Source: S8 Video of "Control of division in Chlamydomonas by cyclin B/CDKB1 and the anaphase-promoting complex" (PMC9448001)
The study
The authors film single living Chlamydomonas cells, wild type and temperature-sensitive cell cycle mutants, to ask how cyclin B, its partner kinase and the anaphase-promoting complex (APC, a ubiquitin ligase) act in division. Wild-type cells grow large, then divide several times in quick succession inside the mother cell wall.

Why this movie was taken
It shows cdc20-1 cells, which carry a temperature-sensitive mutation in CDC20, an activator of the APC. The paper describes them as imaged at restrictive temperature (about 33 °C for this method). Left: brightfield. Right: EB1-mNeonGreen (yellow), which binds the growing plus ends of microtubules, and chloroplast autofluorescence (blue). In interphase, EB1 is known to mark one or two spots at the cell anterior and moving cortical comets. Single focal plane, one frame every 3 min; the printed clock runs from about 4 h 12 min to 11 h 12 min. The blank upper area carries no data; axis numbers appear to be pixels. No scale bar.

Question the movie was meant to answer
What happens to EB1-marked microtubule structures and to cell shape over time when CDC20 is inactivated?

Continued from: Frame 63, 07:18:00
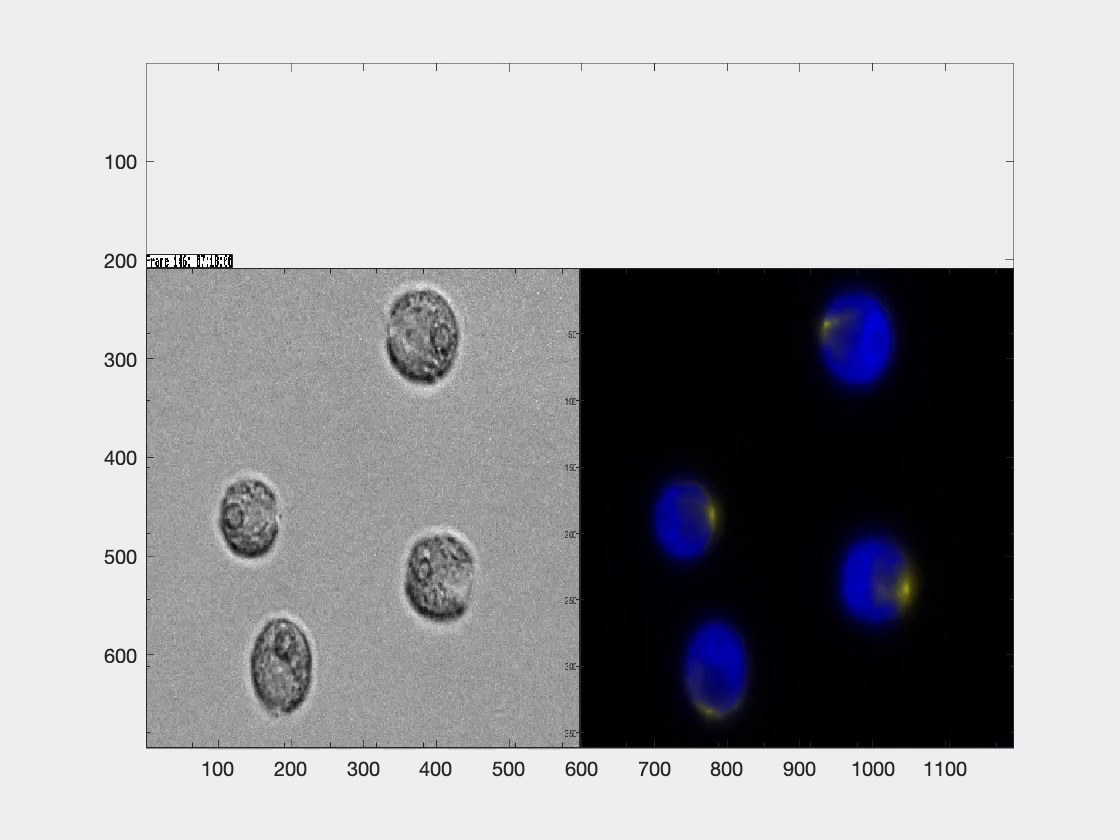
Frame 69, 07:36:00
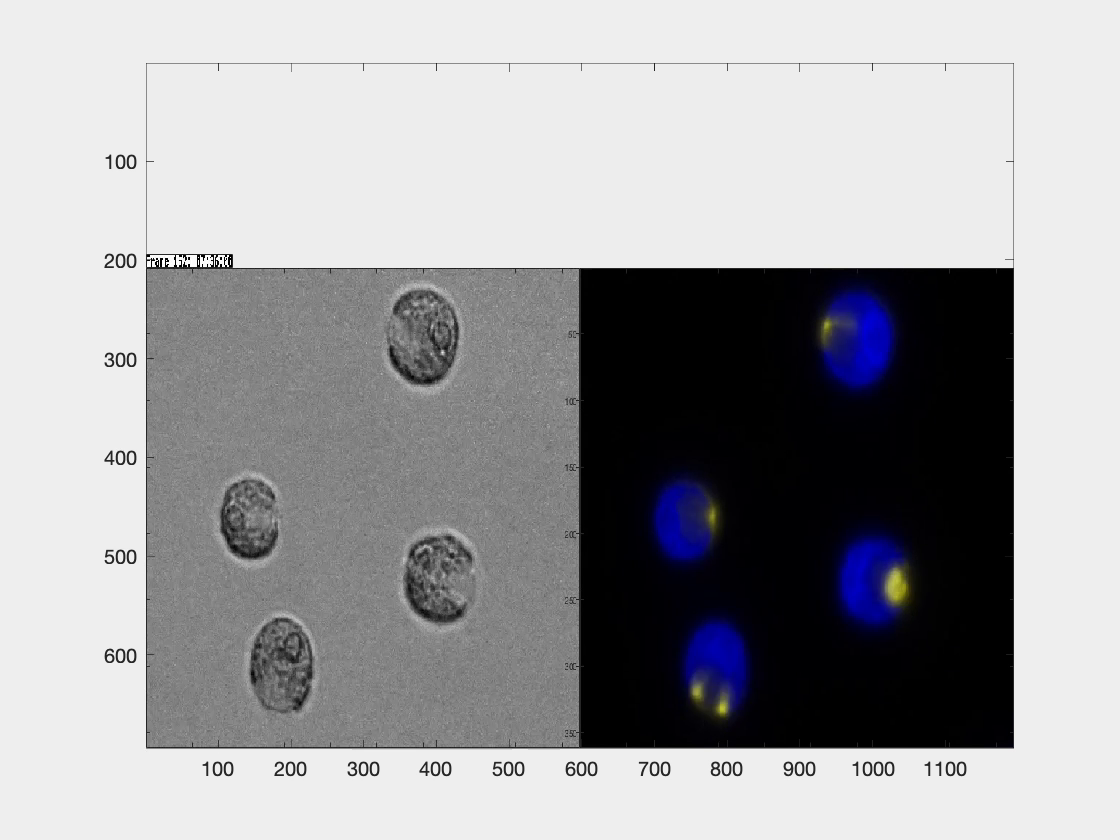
The right cell has probably entered mitosis. Between 07:18 and 07:21 its anterior EB1 focus becomes a broad, bright mass within the cleared cytoplasm, too large and lasting for interphase flicker. It is probably a compact spindle, although its poles cannot be resolved and there is no chromosome marker. Over the next 15 minutes it condenses slightly but neither separates nor gives way to a furrow. That could be the start of a metaphase delay, as expected if APC-CDC20 cannot trigger anaphase, but a longer view is needed.

The elongated cell follows about 12 minutes later: its anterior EB1 brightens at 07:33 and becomes two separated foci by 07:36, probably emerging spindle poles. Its anterior end also flattens, without cleavage.

The top cell keeps its inward streak and gains EB1 along the anterior edge, making a focus shift less likely as the sole explanation. The left cell remains in interphase. Entry into mitosis therefore appears possible under these conditions.

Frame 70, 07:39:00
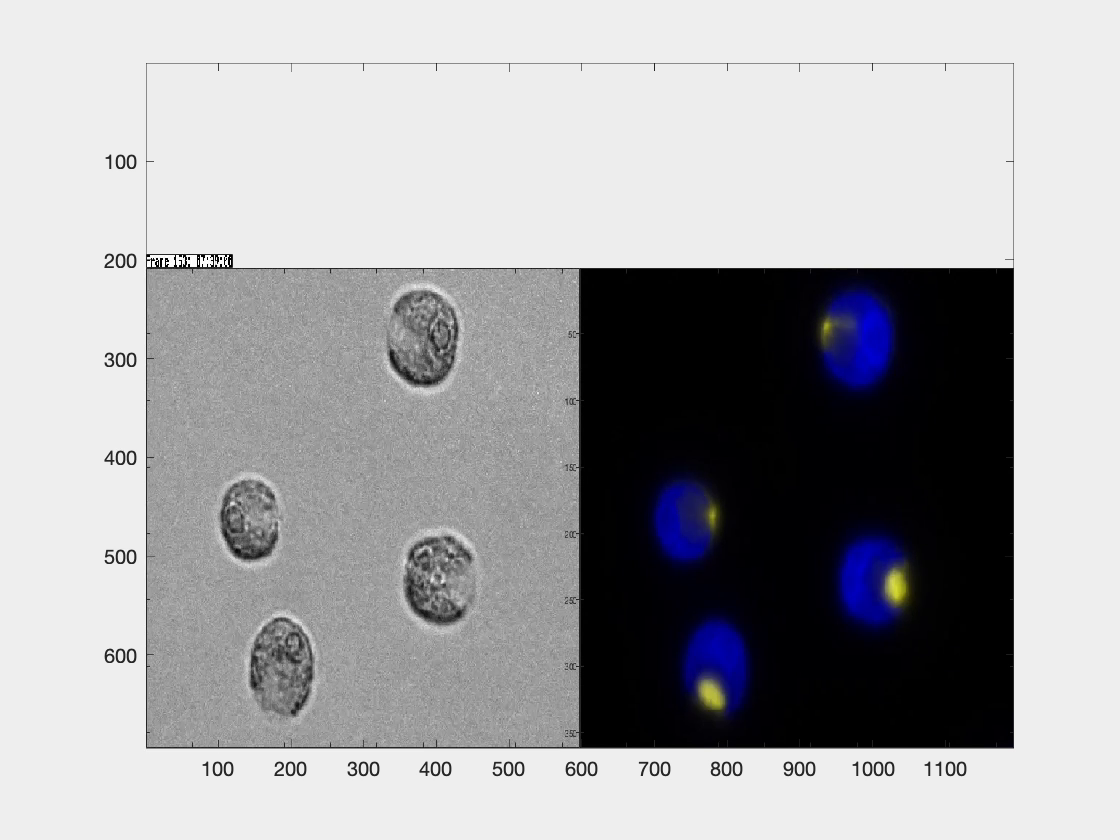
The elongated cell has probably assembled its spindle within these three minutes. The two separate EB1 foci of 07:36 are replaced by one broad, bright mass between their former positions, much like the one in the right cell. This fits the reading of those foci as spindle poles: microtubules growing from both sides have probably filled the space between them, and EB1 now marks plus ends throughout the spindle. In the study's wild-type cell filmed every 10 seconds, two such foci become one filled spindle in about half a minute, so mitotic entry looks normal here. The cell's anterior cytoplasm is also paler, as in the right cell, and no furrow forms.

The right cell keeps its compact mass, now about 18 minutes after it appeared, with no separation into two. The wild-type spindle in that faster movie lasts only about three and a half minutes, so this cell is already well overdue. That persistence is what a failure of APC-CDC20 to trigger anaphase would predict.

The top cell's streak and edge signal are unchanged, though its anterior cytoplasm looks clearer; the left cell remains in interphase.

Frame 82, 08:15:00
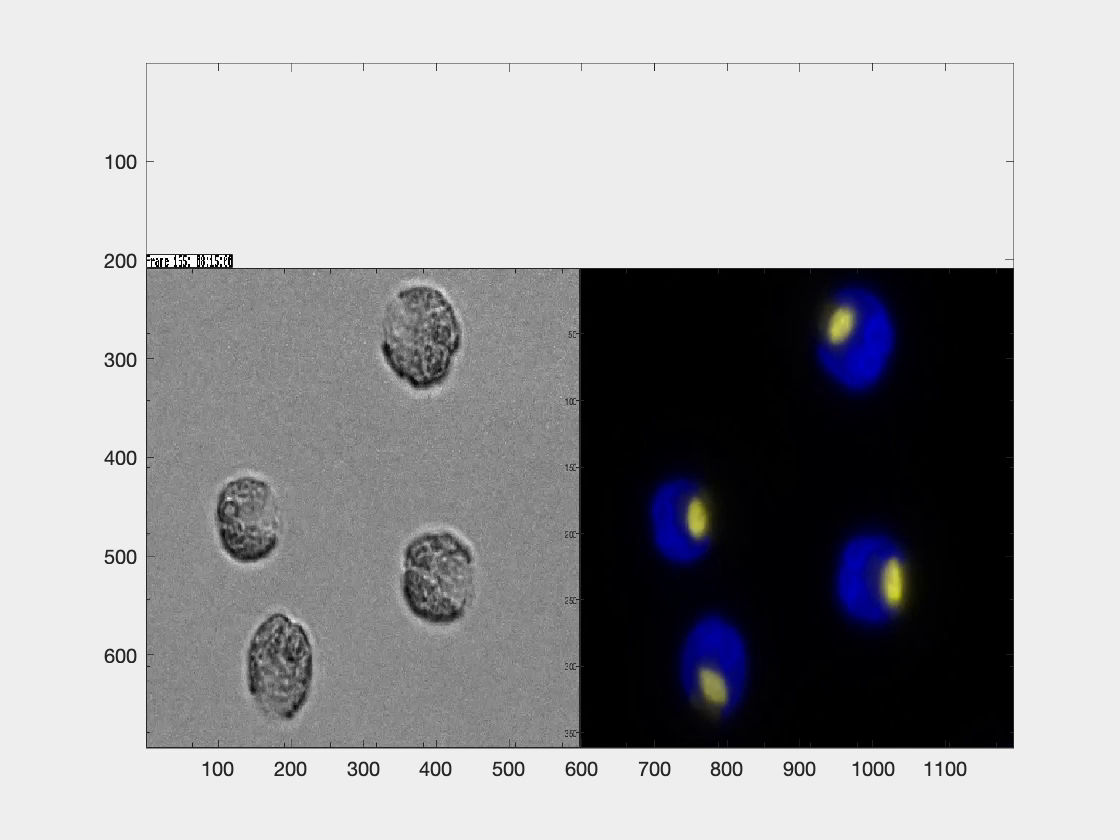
All four cells have now probably entered mitosis, and none visibly leaves it. EB1's anterior focus in the top cell gives way to a broad internal mass by about 07:45, and the left cell follows between about 07:51 and 07:57, so these spindles form quickly. The right cell's mass, which I called compact, lengthens by roughly a quarter into a bar across the anterior-posterior axis, consistent with a bipolar spindle, though its poles are unresolved. It has lasted about 54 minutes and the elongated cell's about 36. In the wild-type movies the spindle lasts only a few minutes and a whole round about 40, so this supports a metaphase-like arrest from failed APC-CDC20 activity, probably with securin and cyclin B undegraded. Chromosome separation cannot be seen.

Chloroplast division nevertheless seems to begin. The top cell's pyrenoid-like ring lengthens from about 07:45, and by 08:15 two bodies flank a new posterior notch; the elongated cell gains a posterior notch beside its ring, and the right cell a smaller one. In the wild-type cell, paired rings flank the posterior notch as the first furrow forms. The left cell's ring blurs around 08:00 and returns smaller, which could be focus or partial dissolution, since pyrenoids normally dissolve and recondense around chloroplast division (PMC13086578). No EB1 array lines the notches and no cell cleaves.

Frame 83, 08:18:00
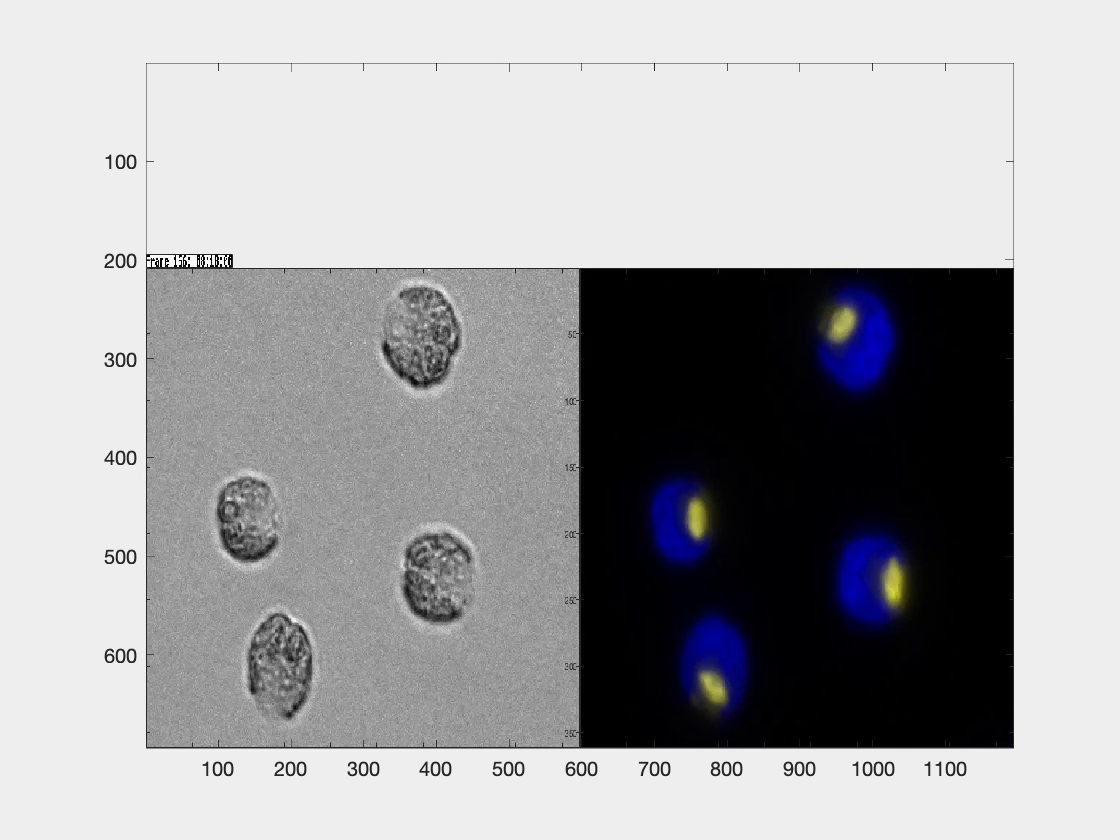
All four cells keep their mitotic EB1 structures, and none shows anaphase-like separation or a return to the anterior interphase focus. The right cell's bar has now lasted about 57 minutes and the elongated cell's about 39, modestly strengthening the case for a metaphase-like arrest. Small changes in the outline of the EB1 masses are no more than flicker. Because EB1 binds growing plus ends, its sustained signal suggests that the arrested spindles are still turning over microtubules, although individual growth events are not resolved.

The posterior notches persist in the top, elongated and right cells without clearly deepening; the right cell's leads into a short pale line. In the study's wild-type movie, the first furrow opens at the anterior and a matching posterior notch appears within the same few minutes, with an EB1 line joining them. Here only the posterior notch is present and no EB1 line runs to it, so the cells have probably started to divide the chloroplast, or an incomplete cleavage, without the furrow microtubules that normally follow anaphase. The left cell still has a single distinct pyrenoid-like ring and no clear notch.

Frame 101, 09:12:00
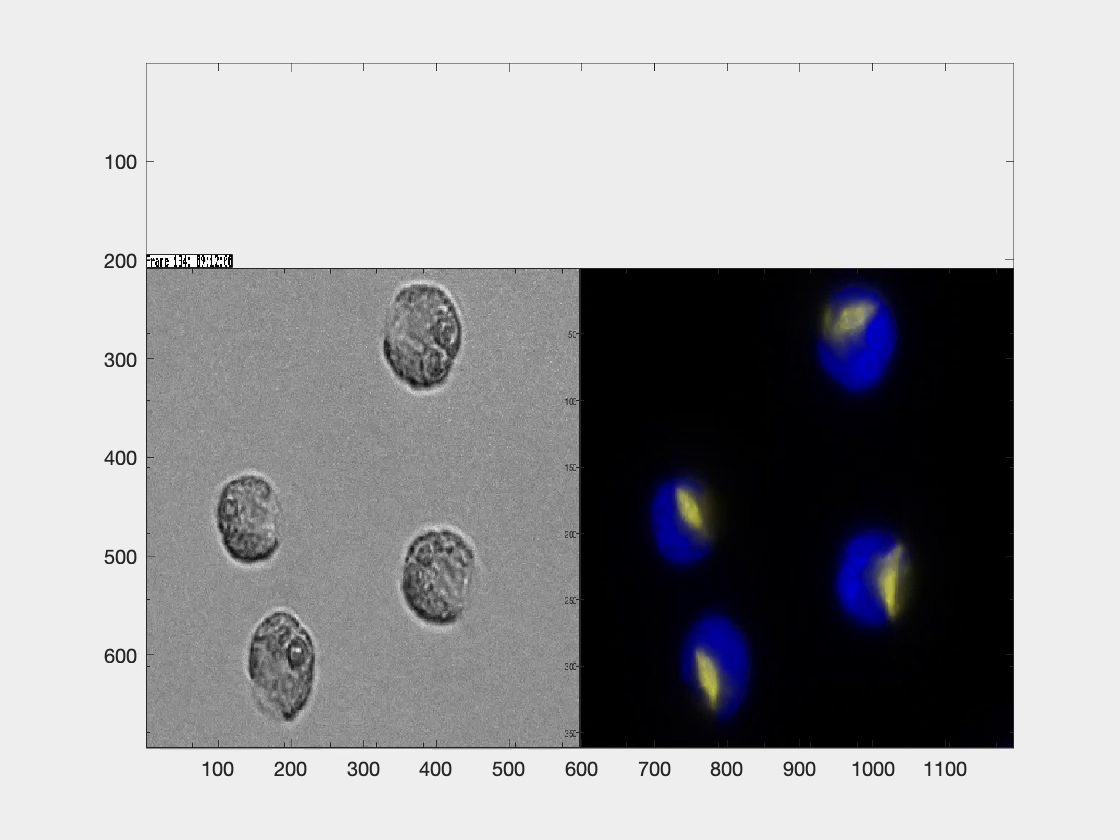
The four cells stay in a prolonged mitosis, but their spindles are changing: each EB1 structure lengthens, by roughly half in the right and elongated cells and by less in the others, without splitting in two. The right cell's bar extends first, then bows into a wedge reaching almost across the cell. From about 08:45 the elongated cell's spindle swings toward the cell's long axis, the left cell's tilts, and the top cell's spreads into a diffuse fan. The right cell's EB1 mass has now lasted about 111 minutes, well beyond a normal division round, which strengthens the case for arrest. Microtubules probably keep growing, and perhaps sliding, while chromatids stay joined because APC-CDC20 cannot release them; chromosomes are not visible, and tilting in this single plane could alter apparent length.

The notches never cut through. The right cell's internal line lengthens diagonally by 08:45 and then fades, and the elongated cell's indentation becomes shallower, so both could be abortive furrowing or temporary chloroplast deformation. The top cell's outline smooths only slightly, and the pale line between its two pyrenoid-like bodies remains. By about 09:03 the elongated cell also shows a second, smaller ring beside the first. Pyrenoid and chloroplast division may thus have begun in both without completed cleavage.

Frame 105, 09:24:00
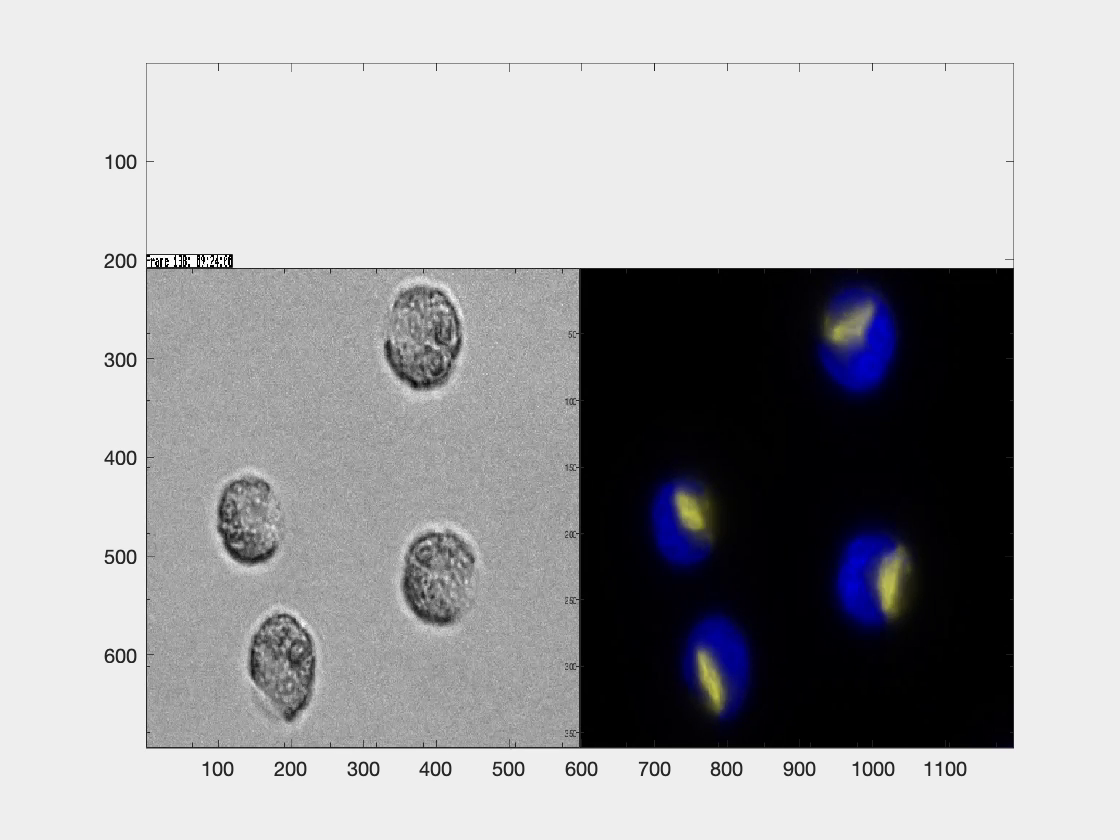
The four cells remain blocked in mitosis, with spindles that change shape without dividing. The right cell's EB1 wedge refills over about nine minutes into a broader bar with haze on its anterior side, now about 123 minutes after it first appeared. The left cell's EB1 mass also thickens, while the elongated cell's stays long and narrow and the top cell's fan bends. None resolves into two masses or returns to an anterior focus. Microtubule ends are probably still growing in arrays that cannot complete anaphase, although rotation through this focal plane could account for some of the broadening.

The top cell keeps two pyrenoid-like rings flanking the pale line from its posterior notch, so its chloroplast has probably stayed partly divided despite the spindle block. The elongated cell also keeps its second, smaller ring, and the right cell may have a second ring too, less clearly. The elongated cell's anterior side lies inside a thin outer line. This could be the mother wall, left behind as the surface retracts, or the edge of chloroplast-free cytoplasm beside the spindle; brightfield cannot separate them, and no cleavage is completed.

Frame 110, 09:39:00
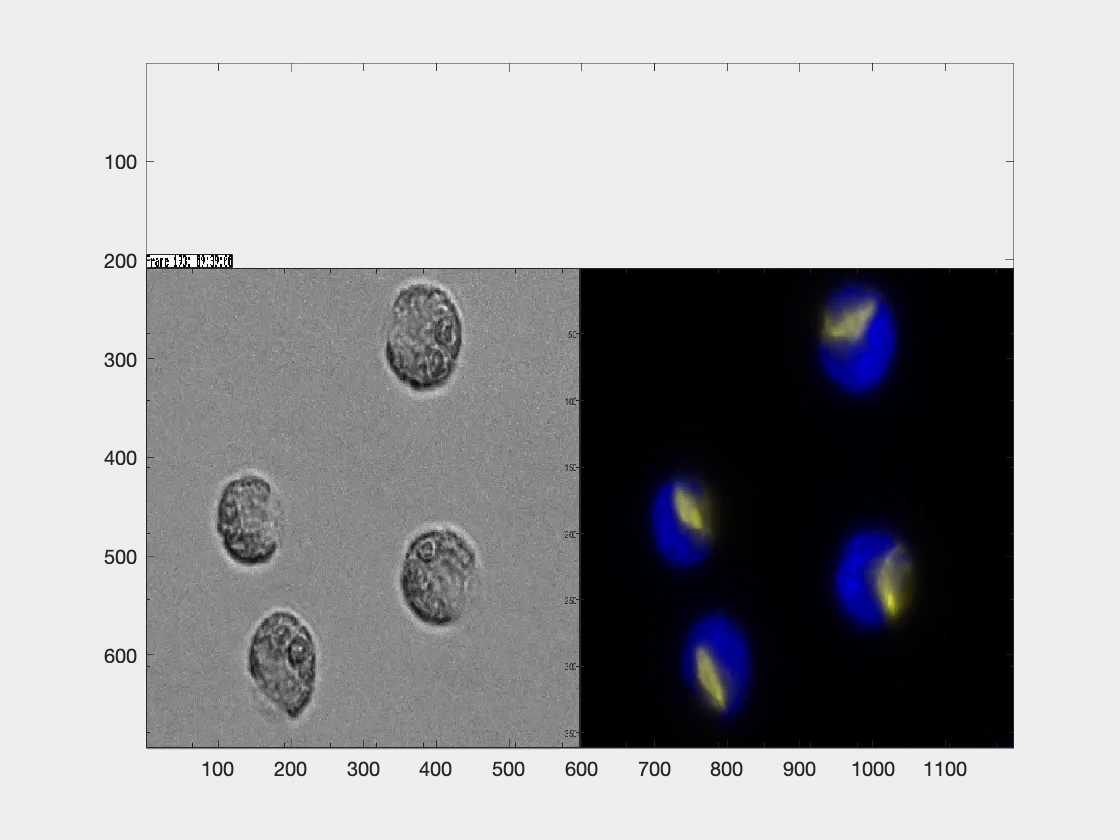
The right cell's arrested spindle is becoming lopsided, about 138 minutes after its EB1 mass appeared. Its bar first narrows, then from about 09:33 EB1 concentrates in a bright spot at one end while the rest fades to a broad haze. Growing plus ends, or microtubules themselves, are probably gathering near one pole as the array loses its symmetry; a tilt through this single plane could also bring one end into focus. One bright end is neither anaphase, which should give two separating masses, nor clear mitotic exit, since no interphase-like pattern has returned.

The other three cells keep their EB1 arrays with only minor shape changes, so the block persists. The top cell's two pyrenoid-like rings are now sharper, strengthening the case for partial chloroplast or pyrenoid division without completed cleavage. The left cell's chloroplast-rich body now ends abruptly at a paler anterior zone, where EB1 lies, and it has a small notch on its posterior side. Chloroplast displacement by the spindle could explain this as well as surface retraction.

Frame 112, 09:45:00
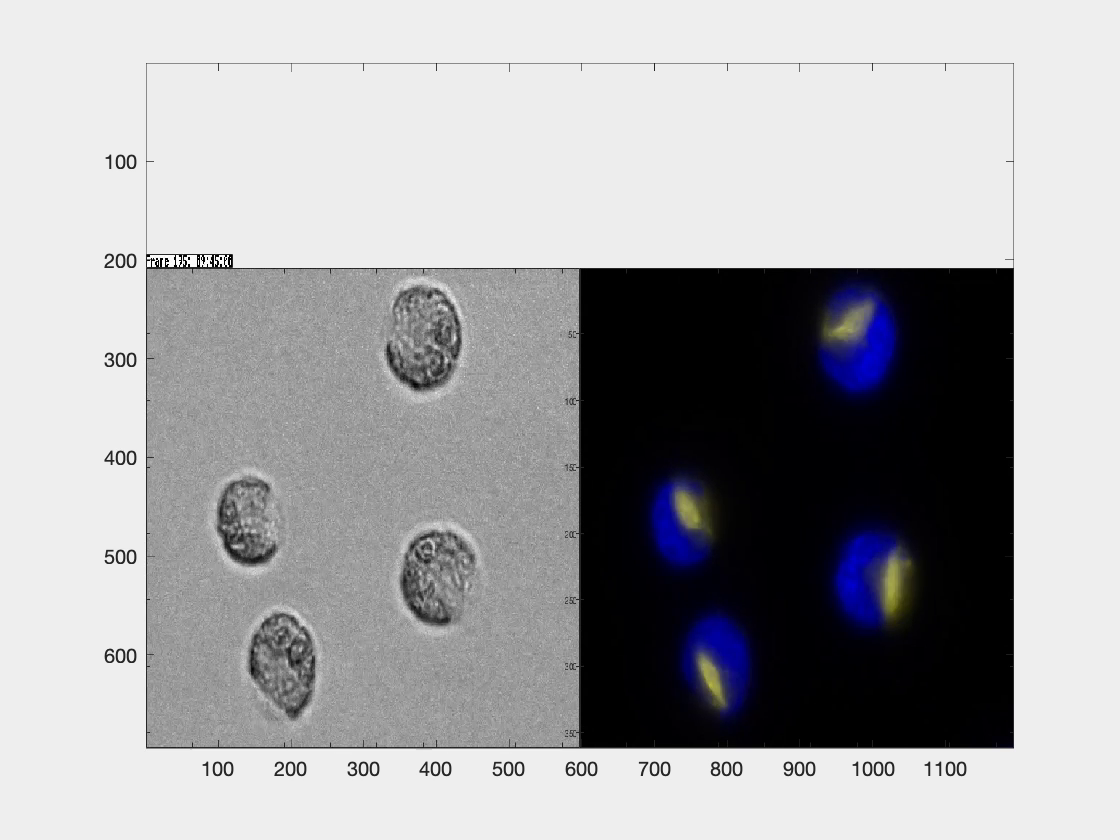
The right cell's arrested spindle regains its even shape. The bright spot at one end spreads along the array at 09:42, and by 09:45 EB1 again fills a nearly uniform bar across the cell, about 144 minutes after the mass appeared. The lopsidedness I described at 09:39 was therefore transient, not a lasting loss of symmetry. Either plus ends were redistributed as microtubules kept turning over, or the spindle rocked through the focal plane. Such quick recovery suggests that the array is still dynamic and argues against collapse or mitotic exit.

The other cells also keep a single EB1 array, with no anaphase-like separation, as expected if APC-CDC20 remains inactive. The elongated cell keeps the two unequal pyrenoid-like rings near its posterior that it has shown for about 40 minutes. As in the top cell, its pyrenoid may have divided or been remade without nuclear division, although a second ring revealed by focus cannot be ruled out. No cell completes cleavage.

